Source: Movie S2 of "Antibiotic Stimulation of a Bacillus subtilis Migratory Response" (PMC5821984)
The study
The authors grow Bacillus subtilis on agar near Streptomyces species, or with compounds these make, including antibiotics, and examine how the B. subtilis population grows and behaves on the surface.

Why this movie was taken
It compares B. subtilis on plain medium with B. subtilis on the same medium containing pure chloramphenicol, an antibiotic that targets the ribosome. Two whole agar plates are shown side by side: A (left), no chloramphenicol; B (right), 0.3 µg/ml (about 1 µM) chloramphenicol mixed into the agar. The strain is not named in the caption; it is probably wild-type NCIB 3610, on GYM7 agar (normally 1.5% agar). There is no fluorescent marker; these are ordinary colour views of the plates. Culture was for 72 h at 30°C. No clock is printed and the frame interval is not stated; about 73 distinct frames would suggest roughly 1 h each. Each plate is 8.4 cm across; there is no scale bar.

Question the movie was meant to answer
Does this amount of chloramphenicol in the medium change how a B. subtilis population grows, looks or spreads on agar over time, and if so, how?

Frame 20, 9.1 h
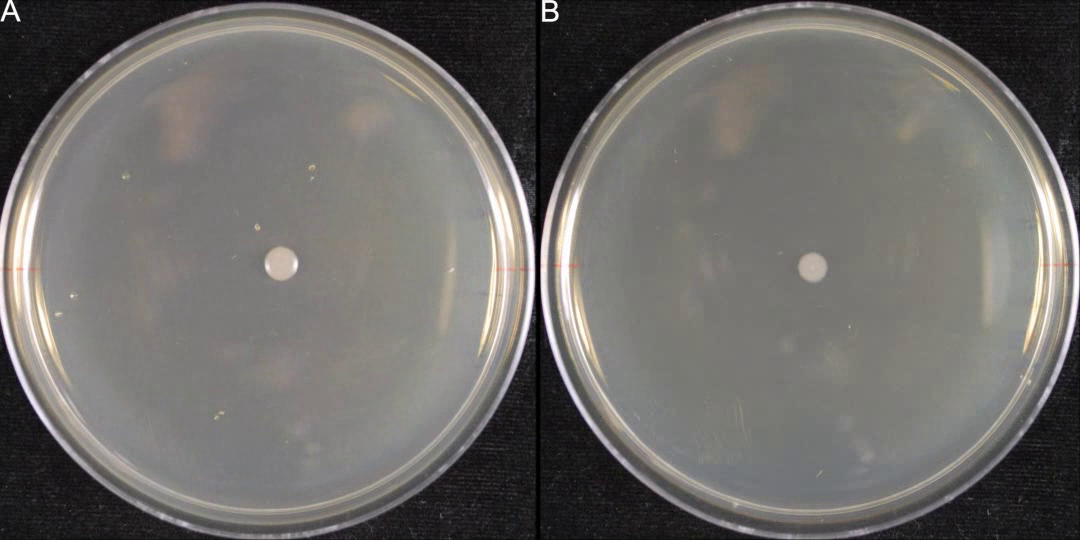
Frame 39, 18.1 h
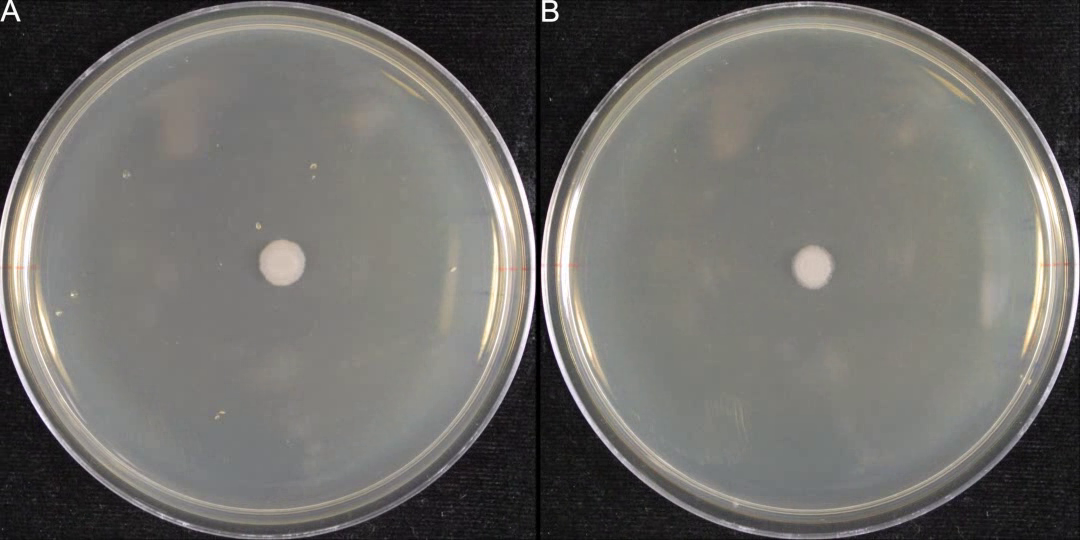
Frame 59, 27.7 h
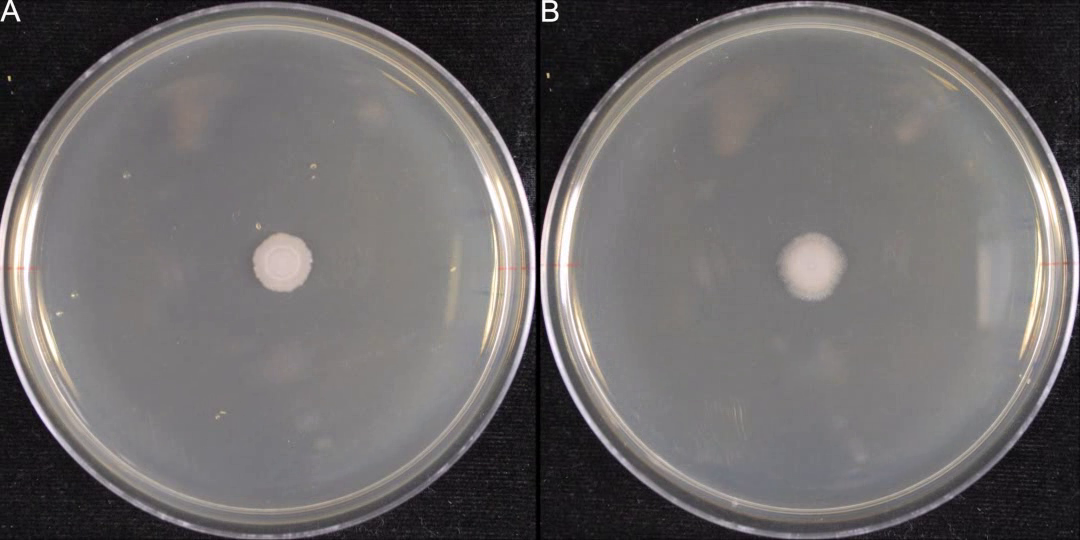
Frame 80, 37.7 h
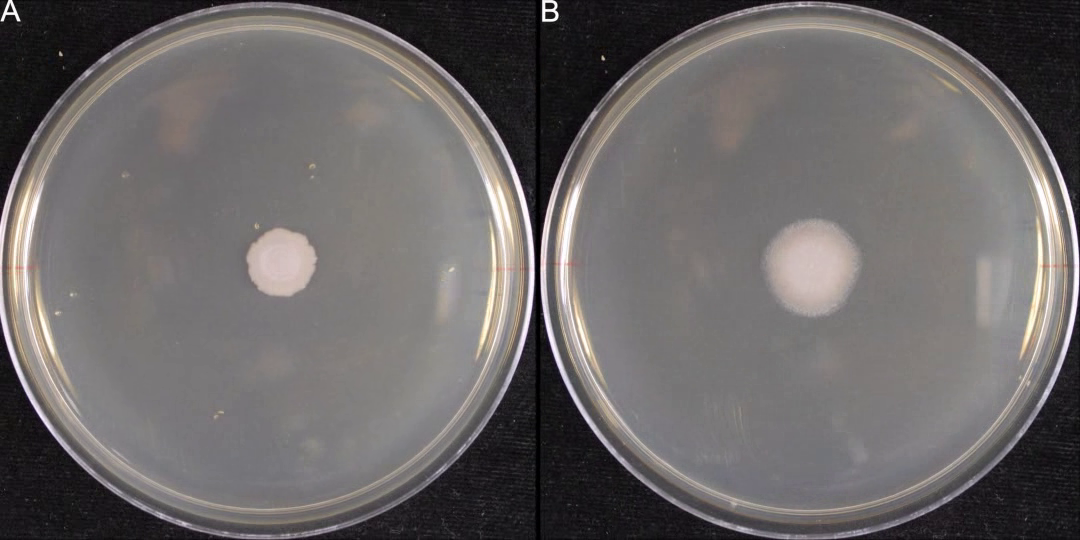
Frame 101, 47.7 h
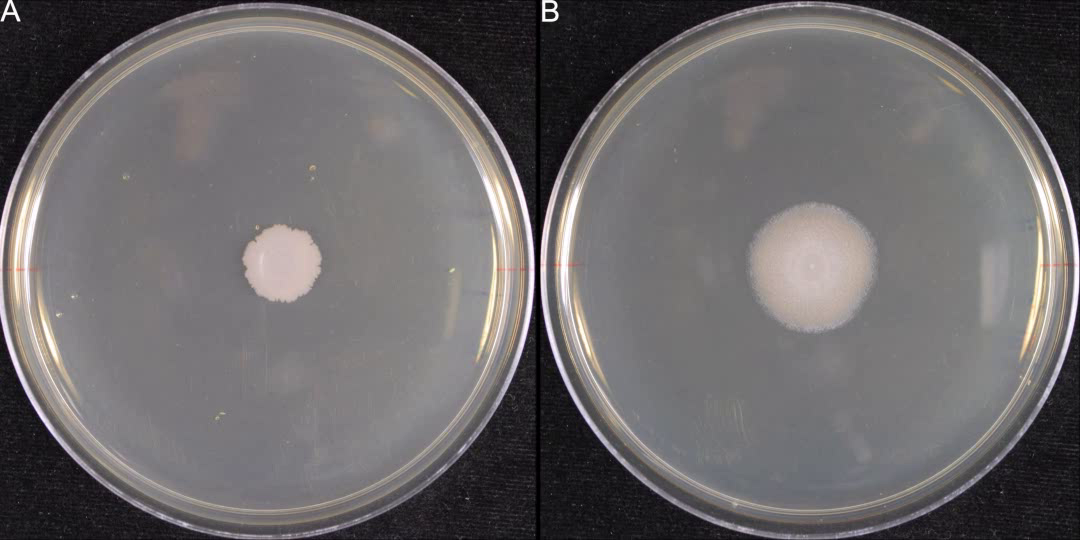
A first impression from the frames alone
Late switch from delayed, compact growth to fast, thin-fringed spreading under a translation inhibitor. Treated cells first lag by about 2-3 h on the label clock and grow as a small compact disc. After about 15-18 h the edge softens, a feathery fringe forms, and the colony overtakes the untreated one at about 23-24 h. Partial ribosome inhibition alone should slow expansion. The long compact phase suggests a threshold (density, surfactin, matrix) or slow regulatory adaptation rather than an immediate physical effect of the drug. The size and shape change are seen; sliding and the cause of the delay are inferred. Drug-induced spreading itself is reported in other work, so the timing of the switch is the less explained part.

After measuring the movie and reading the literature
Drug-treated colony starts slow, then spreads fast
One Bacillus colony on a trace of chloramphenicol grew late and compact, then thinned at its edge and tripled its spreading rate over several hours, while five colonies without drug or far from its source showed only a small, passing softening of the edge.

What is seen. On the single drug plate, a B. subtilis spot becomes visible about three images later than its neighbour and first expands more slowly (0.74 against 1.12 px per image). From about image 10 its edge softens, its expansion rate climbs to 2.2-2.3 px per image by about image 18-19, and it overtakes the untreated colony, whose rate halves. Edge width breaks upward at image 10.25-10.5 by two measures. The reader's observation stands, for 1 of 1 plate.

What needs correcting. The file holds 51 images with four later splices, each detected equally in both plates, so the label hours are too long before frame 106; about 0.9 h per image is inferred, and dated figures do not fix it. The change is a ramp over about eight images: a smooth cubic describes radius nearly as well as two breaks.

Why the delay? Not tested here. The paper's mutants, in coculture, show that the fast phase is sliding. Sensing of the drug is early, since bmrCD is raised by 4-6 h, so a later step limits spreading: filling-in of the spot, surfactin and matrix timing, or drug-driven metabolic change. These movies barely separate them. A strict density threshold has no direct support.

A control result is worth noting. Plate A and all four far colonies in Movie S1 soften at the edge and then re-sharpen, with a peak of only 3-5 px, whereas the drug colony and both colonies near Streptomyces reach 15-17 px (3 of 3). A Streptomyces spot in S1 keeps a constant edge width, so defocus does not explain the S1 bump; on plate A rim sharpness dipped at the same time, so part of that bump may be optical. I first read this as a shared starting time at image 10. Fitting every colony went against that: only 2 of 5 untreated or far colonies give an onset near image 10, and A's disappears with an edge-aligned measure. What remains is that the drug may prolong a weak phase that colonies show anyway. Far S1 colonies may also receive traces of antibiotic.

What is known. The source figures on drug agar are 24 h endpoints, and no kinetics or imaging interval was found in its text. The nearest paper, PMC10983992, from the same group, already says expansion is not visible at 6 h but is at 24 h. New here are only the measured course between those times and the small transient in colonies off drug. This is a modest extension of a known effect.

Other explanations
1. Slow drug-specific adaptation. For: large expression changes between 6 and 24 h, CodY network (PMC10983992). Against: only weakly, by the gradual widening also seen in 5 of 5 colonies off drug or far from its source. 0.4.
2. Pure density/surfactin threshold reached late because growth is slow. For: srfA is density-dependent and dense inocula shorten swarm lag (PMC4616241). Against: lag and onset were not shown to scale; never tested here. 0.3, overlapping the favoured reading.
3. Falling local drug level. Not testable; below 0.1.
4. Mutant outgrowth. Against: B fringes around its rim, and mobilised cells stop on drug-free agar. Below 0.03.
5. Artefact of splices, exposure or focus. Splices fall later; the Streptomyces spot in S1 keeps width 1.7-2.1 px throughout. Below 0.03 for B's switch; the stated hours, however, are unreliable.
6. Smooth acceleration rather than a switch: cannot be excluded for radius (AIC -79.0 vs -81.7); edge width does show a break at image 10.

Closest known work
Nearest: PMC10983992 (opened, passages): same group, strain and 1 uM drug; says 6 h is before expansion is visible and 24 h is expansion, calls it a regulated transition, shows transplant reversal. So delayed onset is already known coarsely. Left as new: the rate and edge-width course between those times, and a small transient edge widening in colonies off drug or far from its source.
PMC5821984 (source, opened): same effect, 24 h endpoints. PMC13689557 (opened, passages): reporter images at 6, 9, 24 h; mobilised at 24 h. PMC4403855 (opened, passages): two-phase sliding, srfA then tapA, no drug, other medium. PMC4616241 (opened, passages): density-triggered surfactin ends a lag, but in swarming. PMC9486643 (opened, passages): untreated 3610 chains expanding from 10.5 h, no drug. PMC1501027 (abstract only): two-stage sliding of a hag mutant.

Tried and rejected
My first version claimed treated and untreated edges begin thinning at the same age (image 10). Fitting all colonies did not support it, so it is withdrawn. Results against me: A edge-aligned onset 5.25 [5-15], dAIC -1.9; dist1 and mid1 fits show no rise; near colonies prox1/prox2 onset about 7 [5-13], weak, not 10. Plate-rim sharpness dips at about images 15-24 in both movies, overlapping the untreated peak; the S1 Streptomyces-spot control stayed at 1.7-2.1 px, so the S1 bump survives, but plate A has no such in-plate control. A single abrupt break was rejected. A check had centring failures (replaced by 24); checks and part of 37 crashed. Matching 24 h figures did not fix the clock. Post-image-34 rates not used for timing.

